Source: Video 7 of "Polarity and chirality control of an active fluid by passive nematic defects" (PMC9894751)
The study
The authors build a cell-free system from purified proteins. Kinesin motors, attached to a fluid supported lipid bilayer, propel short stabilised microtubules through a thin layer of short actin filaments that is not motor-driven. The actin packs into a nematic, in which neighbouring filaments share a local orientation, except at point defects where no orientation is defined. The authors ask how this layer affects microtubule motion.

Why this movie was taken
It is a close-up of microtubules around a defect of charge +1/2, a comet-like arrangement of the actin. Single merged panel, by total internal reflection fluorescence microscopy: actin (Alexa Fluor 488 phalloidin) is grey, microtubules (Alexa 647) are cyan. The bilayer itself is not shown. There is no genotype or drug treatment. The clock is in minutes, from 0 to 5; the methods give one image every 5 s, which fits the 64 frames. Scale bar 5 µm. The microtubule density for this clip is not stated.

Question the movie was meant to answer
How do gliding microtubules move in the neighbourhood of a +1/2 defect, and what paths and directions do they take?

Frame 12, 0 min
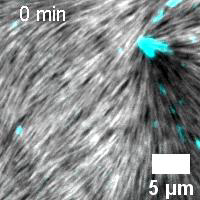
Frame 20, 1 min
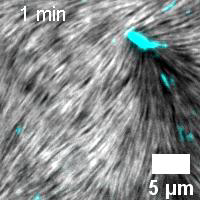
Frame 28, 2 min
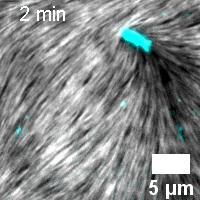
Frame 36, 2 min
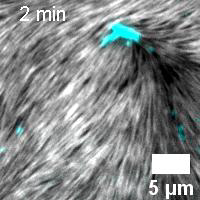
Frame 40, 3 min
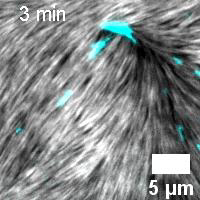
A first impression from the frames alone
A jammed microtubule bundle appears to push the defect headward, and the defect stays displaced after the load leaves. Seen: the fan's convergence point barely moves while the first jam builds (to about frame 20). It then shifts headward by roughly 2-3 µm and stops as the bundle turns sideways (about frames 40-44). It does not clearly return when the core is nearly empty (frames 52-54). The nearly fixed microtubules on the far flank and in the fan rule out simple stage drift. Inference: kinesin thrust, carried by jammed microtubules against actin lying across their path, moves a topological defect in a layer that has no motors of its own. The lag would then be the time needed to indent the arch before the whole director field follows. The lack of recoil suggests plastic or viscous remodelling rather than elastic strain. Spontaneous defect motion or elastic attraction to a defect outside the field remains possible, and the bundle hides the core.

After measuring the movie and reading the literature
A jammed defect moves and stays moved
In one filmed event, a comet-shaped flaw in a motor-free actin layer moved about 2.7 µm forward while motor-driven microtubules were jammed at its tip, and it had not returned when the clip ended about a minute after the bundle left; whether the bundle pushed it was not tested.

The actin layer in this assay has no motors. Kinesin-driven microtubules run through it, and a comet-shaped +1/2 defect gathers them at its tip. The question was whether the jam pushes the defect, and whether the defect stays where it goes. The decisive tests of cause (arresting motors during a push, comparing empty defects of the same age) cannot be run on this clip, and the load comparison I could run failed in two of three movies.

The displacement itself is real, in one event of one. I located the core from the actin director with microtubules masked. It is still for the first minute, moves headward from about frame 13-14, and has mostly stopped by frame 29. From the lightly loaded first frames to the last eight it has moved about 2.8 µm; a second tracker gives 2.9 µm, 2.6 µm headward. Load peaks at frames 8-9, half a minute before motion. Drift is excluded by a stuck particle and by a director that turns 28° near the core but about 4° beyond 6 µm. Masking adds up to 1.5 µm of uncertainty during the jam, mostly against the displacement.

When the core is nearly bare, at frames 52-54, the fan apex is visible at its new place. The track then falls back 1.3-1.5 µm, perhaps partial recoil, yet at least 2 µm remains to the end. New microtubules arrive within seconds, so recoil was barely tested.

Order, direction and locality fit a push. In the settled nematic of Video 2, lightly loaded +1/2 defects never moved more than 0.81 µm headward in 62 five-minute windows. A single microtubule in Video 5 left a smaller shift of about 1.5 µm, and 1 of 3 loaded defects in Video 8 moved 1.2 µm. Against this, load does not predict headward motion in Videos 2 and 6, and in Video 1, with no microtubules shown and soon after assembly, +1/2 defects moved up to 3 µm. If this nematic was young, coarsening could have coincided with the jam. I put pushing at about 50%; plasticity is inference.

The paper reports deformation but says it recovers and that defects are stable in time and space. Supplementary Fig. 4 shows one such recovery. Fig. 4c shows this same event for its ejection direction without remarking on the shift. So what is new is narrow: one defect whose shift outlasted the load within the clip. Searches found nothing closer than defect propulsion in media that are themselves active, read as abstracts only. Cores tracked across many loaded and empty defects of the same age would decide it.

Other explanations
1. Spontaneous coarsening or elastic drift of a young nematic, about 30%. For: in Video 1 (no microtubules shown, late assembly) several +1/2 defects move 2.3-3.1 µm in about 3-4 min, one of them (2.7 µm) 7.7-8.8 µm from the nearest -1/2. Against: the main core is still for the first minute, then moves suddenly and plateaus; Video 2 defects move at most 0.81 µm headward. The age of this nematic is unknown.
2. Transient deformation with slow or incomplete recovery, as the paper describes, about 15% as the whole account. For: the fall of 1.3-1.5 µm at frames 54-56. Against: about 2-2.7 µm remains at the end, whereas Supplementary Fig. 4 shows recovery within about 20 s.
3. Tracking artefact from masking or merge bleed-through, under 5%. Mask bias is mostly opposite to the displacement, and the apex is visible by eye with the core nearly empty.
4. Stage drift, under 2%.

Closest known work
PMC9894751 (source, opened, the only paper opened): same system and same event; reports deformation at +1/2 defects that reverts almost completely, and calls defects stable. What is left as new: a shift of 2.6-2.9 µm that had not returned when the clip ended, in one event. 
PMC9929493 (search abstract only): +1/2 self-propulsion in active nematics, where the ordered material is itself active. 
PMC8791053 (abstract only): flow and self-propulsion of +1/2 defects in active films; same difference. 
PMC9652398 (abstract only): passive nematic driven by small-molecule flow, generating defects. 
PMC10939095 (abstract only): rotating colloids in nematics extend, depin and contract defects. 
Bacteria distorting a liquid crystal is a lead from memory; my search did not return it, so it is untested.

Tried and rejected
A global analytic fit of the director was ill-conditioned and gave wild centres; discarded. The first multi-movie tracker returned no output and was replaced. The new tracker recovers the visible shift in the main movie; the 'defects' it also finds at the scale bar are false tracks. Frame-to-frame actin correlation recovered a synthetic shift but gave inconsistent flow in real frames, so advection and reorientation were not separated. A load-motion correlation was not found in Videos 2 or 6. A check crashed and was rerun as a check.

